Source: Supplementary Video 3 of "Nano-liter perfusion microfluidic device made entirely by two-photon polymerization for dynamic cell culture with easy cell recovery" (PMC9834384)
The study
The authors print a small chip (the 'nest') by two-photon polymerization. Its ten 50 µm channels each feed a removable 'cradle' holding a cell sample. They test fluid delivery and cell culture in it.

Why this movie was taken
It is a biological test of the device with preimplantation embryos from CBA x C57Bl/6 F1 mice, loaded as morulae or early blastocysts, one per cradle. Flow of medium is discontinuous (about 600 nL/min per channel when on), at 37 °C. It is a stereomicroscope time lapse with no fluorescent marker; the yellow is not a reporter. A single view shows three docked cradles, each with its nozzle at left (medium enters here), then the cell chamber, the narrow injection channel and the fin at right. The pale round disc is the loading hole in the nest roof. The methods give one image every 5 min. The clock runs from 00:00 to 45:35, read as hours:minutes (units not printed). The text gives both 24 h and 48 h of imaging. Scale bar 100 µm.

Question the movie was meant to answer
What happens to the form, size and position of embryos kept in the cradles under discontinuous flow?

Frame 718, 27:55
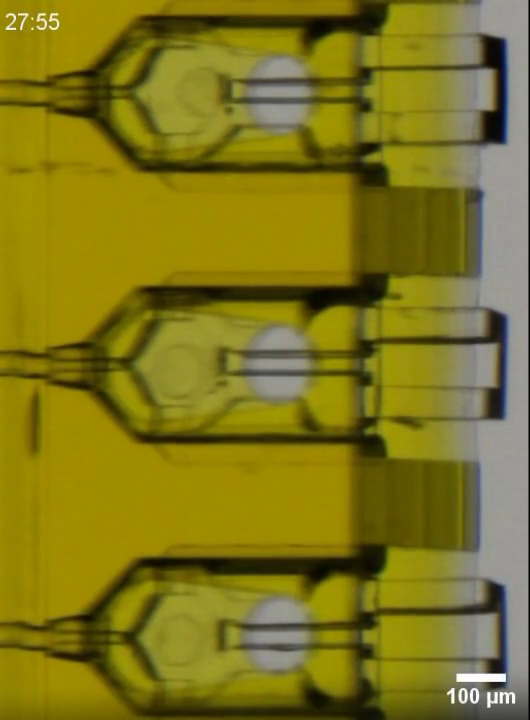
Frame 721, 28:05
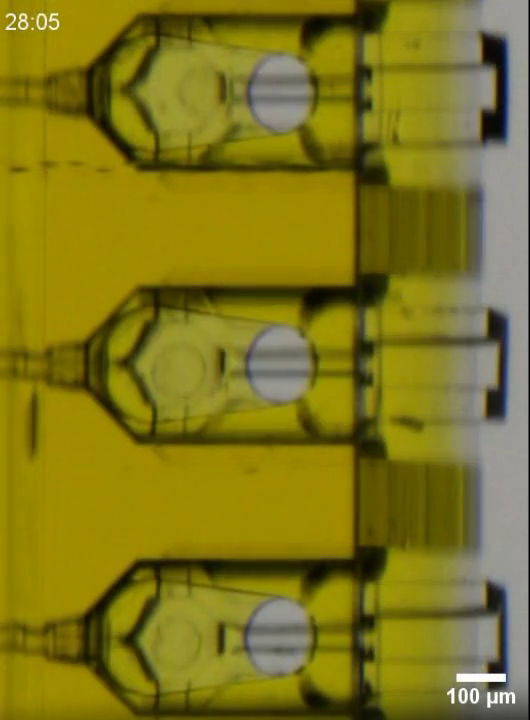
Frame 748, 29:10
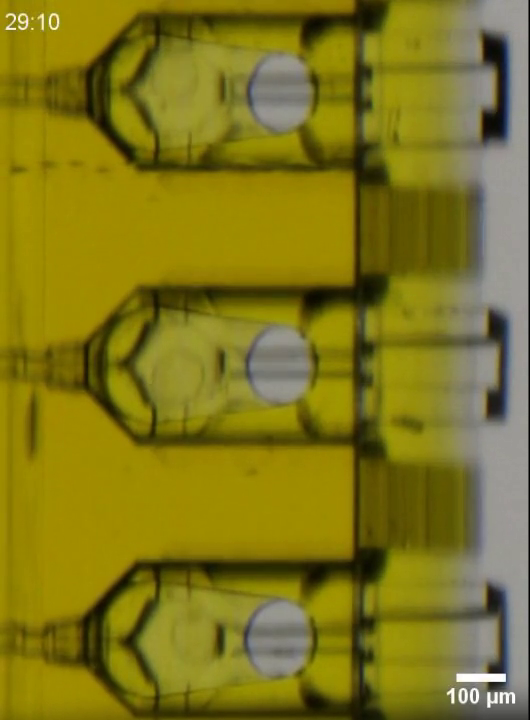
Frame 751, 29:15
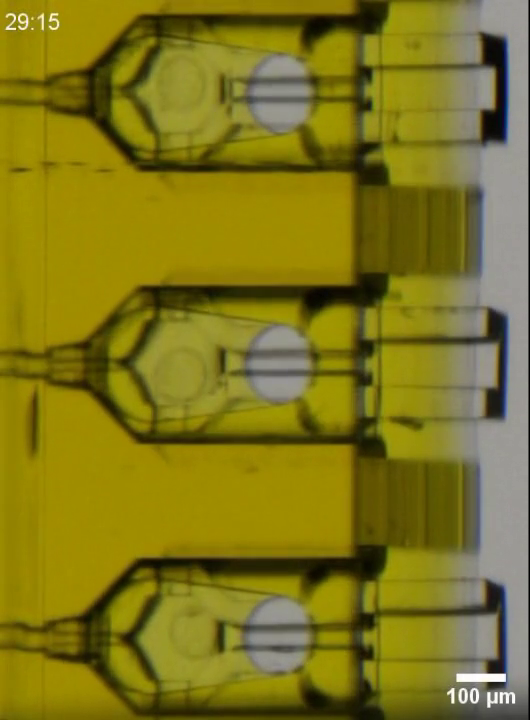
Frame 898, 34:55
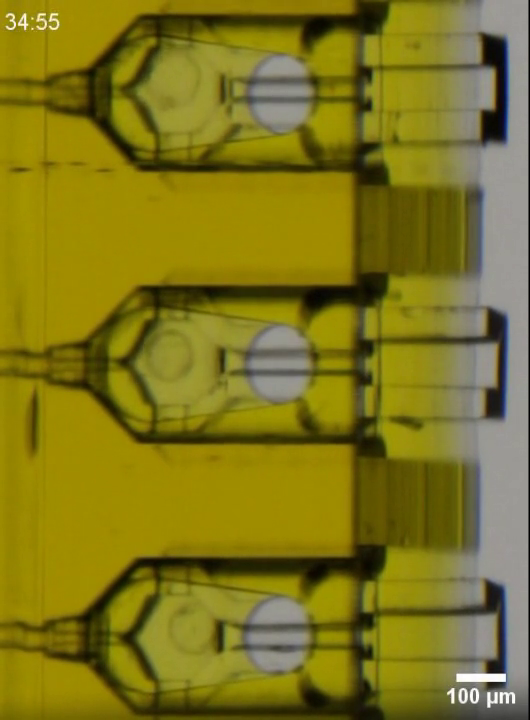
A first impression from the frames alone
Abrupt partial collapse of one expanded blastocyst, with no matching change in the lower embryo. Earlier measurement: the middle embryo falls from about 118-120 to 103-106 µm between 33:30 and 33:35 and its interior darkens. It is still small and grey at 33:50 and 34:55. Cradle focus is unchanged and the lower embryo does not shrink in that step. From other work, rupture of the trophectoderm seal lets blastocoel fluid out within minutes. This is the best evidence in the movie that a sealed, pressurised cavity had formed on the chip. The leak itself is inferred, because no junction or cell is resolved.

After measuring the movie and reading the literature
Mouse blastocyst abruptly shrinks inside printed chip
One of three mouse embryos filmed on the chip lost roughly a third of its estimated volume within five minutes and regained about half of the lost diameter over four hours, which fits the well-known collapse of an expanded blastocyst.

Three limits come first. Leak, seal rupture and pressure cannot be tested in this movie, because there is no junction marker, no impermeant dye and only one image per five minutes. There is one clear event, in one of three embryos. The pump log is not available.

An expanded mouse blastocyst is a hollow ball of cells filled with fluid, and in culture it may shrink suddenly and refill. The middle embryo does this. Between the consecutive images at 33:30 and 33:35 its outline falls from 107.8 to 92.9 µm by contour and from a median of 105.2 to 93.6 µm by circle fit, about a third of the volume if it is a sphere. Image-to-image scatter is about 2 µm and the next largest drop is 5.7 µm. The embryo shifts slightly at the step, so I compared only frames where it sits in the same place: 21 frames before give 101.8-110.4 µm and 11 after give 90.9-95.2 µm, with no overlap. Cradle position and focus do not change. The interior darkens, but by only 3 grey levels. The embryo stays small past 34:55 and reaches 99-100 µm about four hours after the step.

The lower embryo does not shrink. The upper embryo is unresolved. It was moving, and its median falls from 110.8 to 99.8 µm one image earlier, but only two matched frames exist before that, and one of them is already small.

Movement as such changes apparent size little: in Video 4 all four embryos keep their median size within about 6% between left and right positions. A flow trigger is not supported: of 27 position jumps, 2 were followed by a loss of 8 µm or more, and 0 of 6 in the middle embryo.

The best reading is a partial collapse and re-expansion of one blastocyst. Fluid leaving a cavity is inferred. Rupture against active contraction is open, and the first reader's claim of a sealed, pressurised cavity is wider than the evidence.

The source paper reports development, expansion and movement with flow, and I found no mention of collapse in its text, Fig. 8 or supplement. The behaviour is known: mouse collapse and its proposed cause are in PMC5383253, the mouse contractions of Niimura 2003 are cited in PMC6993169 and PMC6334947, and mouse collapse traces are in PMC12043133. Only the perfused printed chip is new. A pump log aligned with all channels would be the useful next test.

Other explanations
1. Focus, height or movement artefact, 0.05. For: the embryo moves about 4-5 px left at the step; the lower embryo changes 99.8 to 94.2 µm with a 7 px move (frame 849). Against: matched-position diameters do not overlap, cradle focus is constant, and in Video 4 all 4 embryos keep left and right median diameters within about 6% (32/32, 41/41, 34/35, 32/34 px), with the larger size on the right. Height was not measured directly.
2. Flow-triggered collapse (a cause, not an alternative to collapse), 0.05. For: the upper embryo left the channel end at 33:10 and may have shrunk at 33:30. Against: of 27 jumps over 6 px in the three embryos after frame 763, only 2 were followed by a loss of 8 µm or more, both in the upper embryo, one of them the unresolved drop above; 0 of 6 in the middle, and the middle embryo made no such jump just before its collapse. No pump log; jumps are only a proxy for flow.
3. Active contraction instead of passive leak: not separable, open.
4. Rotation of an oval or hatching embryo, 0.05. For: oval outline afterwards. Against: no axis lengthens at the step; equivalent diameter falls.
5. Degeneration, 0.02. Against: later re-expansion.

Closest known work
Nearest opened: PMC5383253, mouse blastocyst time lapse; says collapse within the zona is already recognised and that trophectoderm rupture has been reported to leak blastocoel fluid. Same species, behaviour and proposed cause; differs in static culture and hatching focus.
PMC6993169 (opened): human; reviews Niimura 2003 on mouse weak contractions and strong collapse, and rabbit contraction and re-expansion from 1929; cut-off >50% volume.
PMC6334947 (opened): human, images every 5 min; cites Niimura's 20% volume cut-off in mouse, by which the present 30-36% would be a strong contraction. Niimura's paper was not opened.
PMC12043133 (opened): mouse blastocyst area traces with collapse; a Na+ rise before collapse in one embryo.
PMC11674278 (opened): mouse embryos in dynamic microfluidic culture; no collapse passage found with my search words.
PMC6993166 and PMC11247853: search results only.
Left as new: only the setting, one instance in this perfused printed chip.

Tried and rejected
A ring fit without background subtraction locked on fixed rings in the upper chamber. Lower-embryo outliers at 875-877 and 893-901 and middle outliers at 979-995 are wrong locks. A drop in the middle embryo near 38:00-38:05 looks possible by eye but contours fail in poor focus; not counted. A smaller step at 42:50-42:55 (104.9 to 99.9 µm) and a lower-embryo dip at 945-947 with movement were not counted. The first Video 4 tracking failed for 2 of 4 embryos and was redone with a narrower radius range. My first, stronger statement that the upper embryo also shrank was withdrawn after the position-matched test.

